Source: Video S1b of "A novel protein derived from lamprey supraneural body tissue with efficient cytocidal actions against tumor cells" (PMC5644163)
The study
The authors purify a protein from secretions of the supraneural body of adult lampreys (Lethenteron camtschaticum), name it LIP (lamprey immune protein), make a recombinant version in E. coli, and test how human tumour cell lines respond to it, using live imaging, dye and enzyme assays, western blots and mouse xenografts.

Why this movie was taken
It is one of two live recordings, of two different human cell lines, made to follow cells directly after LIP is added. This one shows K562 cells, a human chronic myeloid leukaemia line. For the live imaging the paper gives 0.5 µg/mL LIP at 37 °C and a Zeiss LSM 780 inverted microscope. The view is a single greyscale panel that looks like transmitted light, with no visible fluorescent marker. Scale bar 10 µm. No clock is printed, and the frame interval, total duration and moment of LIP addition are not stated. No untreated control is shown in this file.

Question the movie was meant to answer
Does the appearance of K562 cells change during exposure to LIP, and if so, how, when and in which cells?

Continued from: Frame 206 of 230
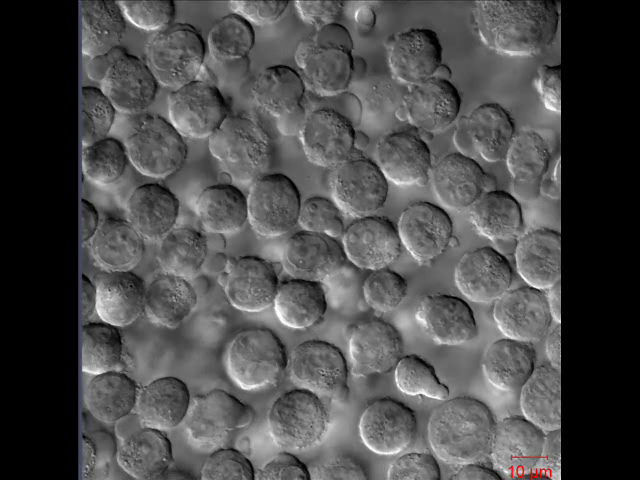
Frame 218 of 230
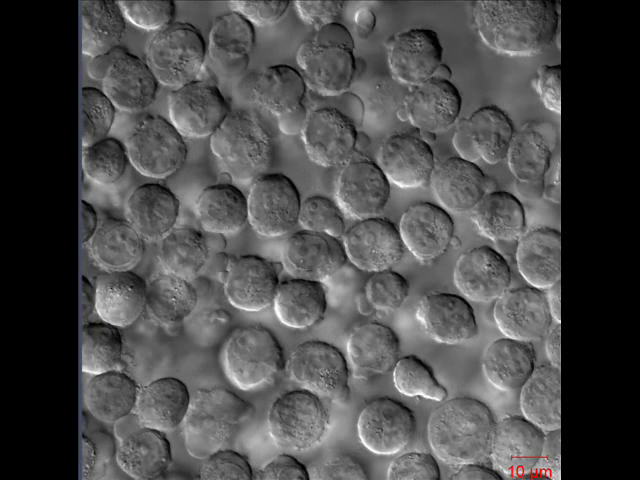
Membrane detachment is still spreading to new sites, and it builds up over successive recorded images. The small round K562 cell to the right of the central touching pair starts with a nearly plain edge, then raises a lobe about 4 µm across at its lower left, followed by a smaller one underneath. The lower-left lobed cell gradually pushes out a broad, smooth bulge from its lower-left side while its right-hand lobe fades. Cytosol is probably escaping into whichever stretch of membrane the cortex has released last, though slow rotation could also shift lobes around a cell. The same lower-left cell loses contrast at its edge while its outline stays thin and sharp, as it would if its cytoplasm were thinning or the cell flattening.

The oval cell near the right edge begins to raise a clear cap on its upper side. The clear lobe under a round upper-left cell sharpens as the body above it lengthens, so focus may contribute there.

The hazy cell is unchanged and still uninterpretable. Most other bodies keep their granules and size, so by this late stage injury remains mainly local blebbing. Without a control, LIP is a plausible cause, not a demonstrated one.

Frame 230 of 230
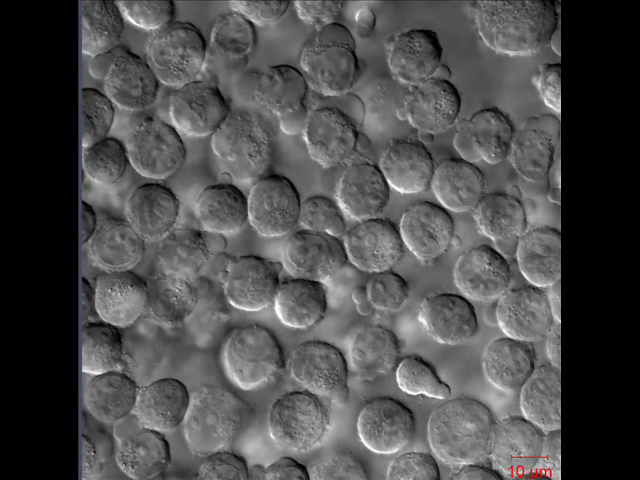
The K562 cells end the movie with many membrane blebs but mostly intact bodies. In the small cell right of the central pair, the lower lobes travel up to its left side over successive images and end as a sharp cluster. Their shared shift suggests that the cell is slowly rotating, so detachment need not be spreading there.

The oval cell near the right edge enlarges the clear cap on its upper side in each new image while its lower lobe fades, so one stretch of membrane inflates as another subsides, or the cell turns. A right-hand cell becomes knobbly with a small sphere above it. The cell above the budded one pales and the rosette blurs, which may be focus.

The lower-left lobed cell becomes rounder and paler, and over the last several images its edge contrast has dropped by about a third while an adjacent cell kept its own. It is a better candidate for leakage than the hazy cell, although flattening would look similar. Overall, appearance changes cell by cell, through granule-poor blebs. Cells that can be followed from the start finish close to their original diameter, so there is no general swelling. That fits LIP loosening membrane from cortex, perhaps through limited pore leakage, but apoptosis or culture stress remains possible without a control or known addition time.

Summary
A K562 cell stays round because its actomyosin cortex holds the plasma membrane while ion pumps and membrane barrier function maintain its volume. No clock is given, so times are frame numbers, and the file holds only 38 recorded images, each repeated for about six frames. At frame 1 most cells were smooth spheres, and a few were already abnormal. At frame 13 nearly all cells narrowed at once, by about 6% in diameter, and part of this was regained by frame 19. Small blebs appeared from about frame 26 to 37, spread between cells by frame 56 and enlarged through frames 69 to 100. Later, more cells carried clear lobes several micrometres wide, while granules stayed in the body. Probably membrane detached from the cortex and cytosol filled the gap. Some lobes shrank or vanished, but rotation and three episodes of refocusing (frames 13 to 26, 125 to 130 and 178 to 183) prevent calling this retraction. Most bodies kept their granules. Median diameter rose about 3% between frames 25 and 124, and cells that can be followed from the start ended close to their original diameter.

The rosette exposed at frame 129 is probably older damage, since it occupies the place of the compact, budded cell seen in the lower left at frame 1.

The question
The movie answers partly. Appearance does change: many cells acquire persistent, smooth, granule-poor blebs, clear when frame 1 is compared with frames 56, 110, 165 and 230. The change starts at different times and spares some cells, including several smooth ones lower in the field. Bleb growth over successive images, as near frames 31, 81 to 93, 141 and 219 to 230, is the best evidence against a focus artefact alone. Swelling beyond the starting size is not seen across the population, and lysis is not shown in any cell. The companion MCF-7 recording also shows an abrupt step with wrinkled cells at frame 13 and translucent blebs later, so frame 13 may mark LIP addition and blebbing is common to both lines. Real timing cannot be given. Neither recording includes an untreated control, so blebbing cannot be assigned to LIP rather than apoptosis or culture stress.

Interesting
1. Granules stop at a sharp boundary below clear lobes (frames 153, 206 and 230). A residual cortex may act as a sieve. I am confident of the exclusion, less so of its cause. With other pore-forming toxins, blebs can wall off damaged membrane and help cells survive [PMC6420883], so these lobes could be defence as well as injury. Imaging labelled actin, membrane, calcium and organelles together would test it.

2. Apparent loss of cell contents must be separated from focus. The cell left of the upper-right pair fades by frame 177, is fully granular at frames 178 to 182 and fades again, so it merely left the focal plane. The top-centre cell blurs around a sphere between frames 56 and 110 and never returns, so lysis, displacement or a face-on bleb all remain possible. The lower-left lobed cell loses about a third of its edge contrast between frames 194 and 230 with its outline still sharp, the best hint of leakage. Confidence is low. Propidium iodide and z-stacks would decide.

3. The sudden narrowing at frame 13 and partial rebound look like a brief osmotic shock, perhaps from the added solution, but refocusing contributes. The measured narrowing is firm, its cause a guess. A buffer-only addition with volume measurement would separate this from LIP. Neighbours then differ greatly, some with several lobes and others smooth; labelled LIP and a cell-cycle reporter, with untreated and heat-inactivated-LIP controls, could link dose per cell to blebbing.

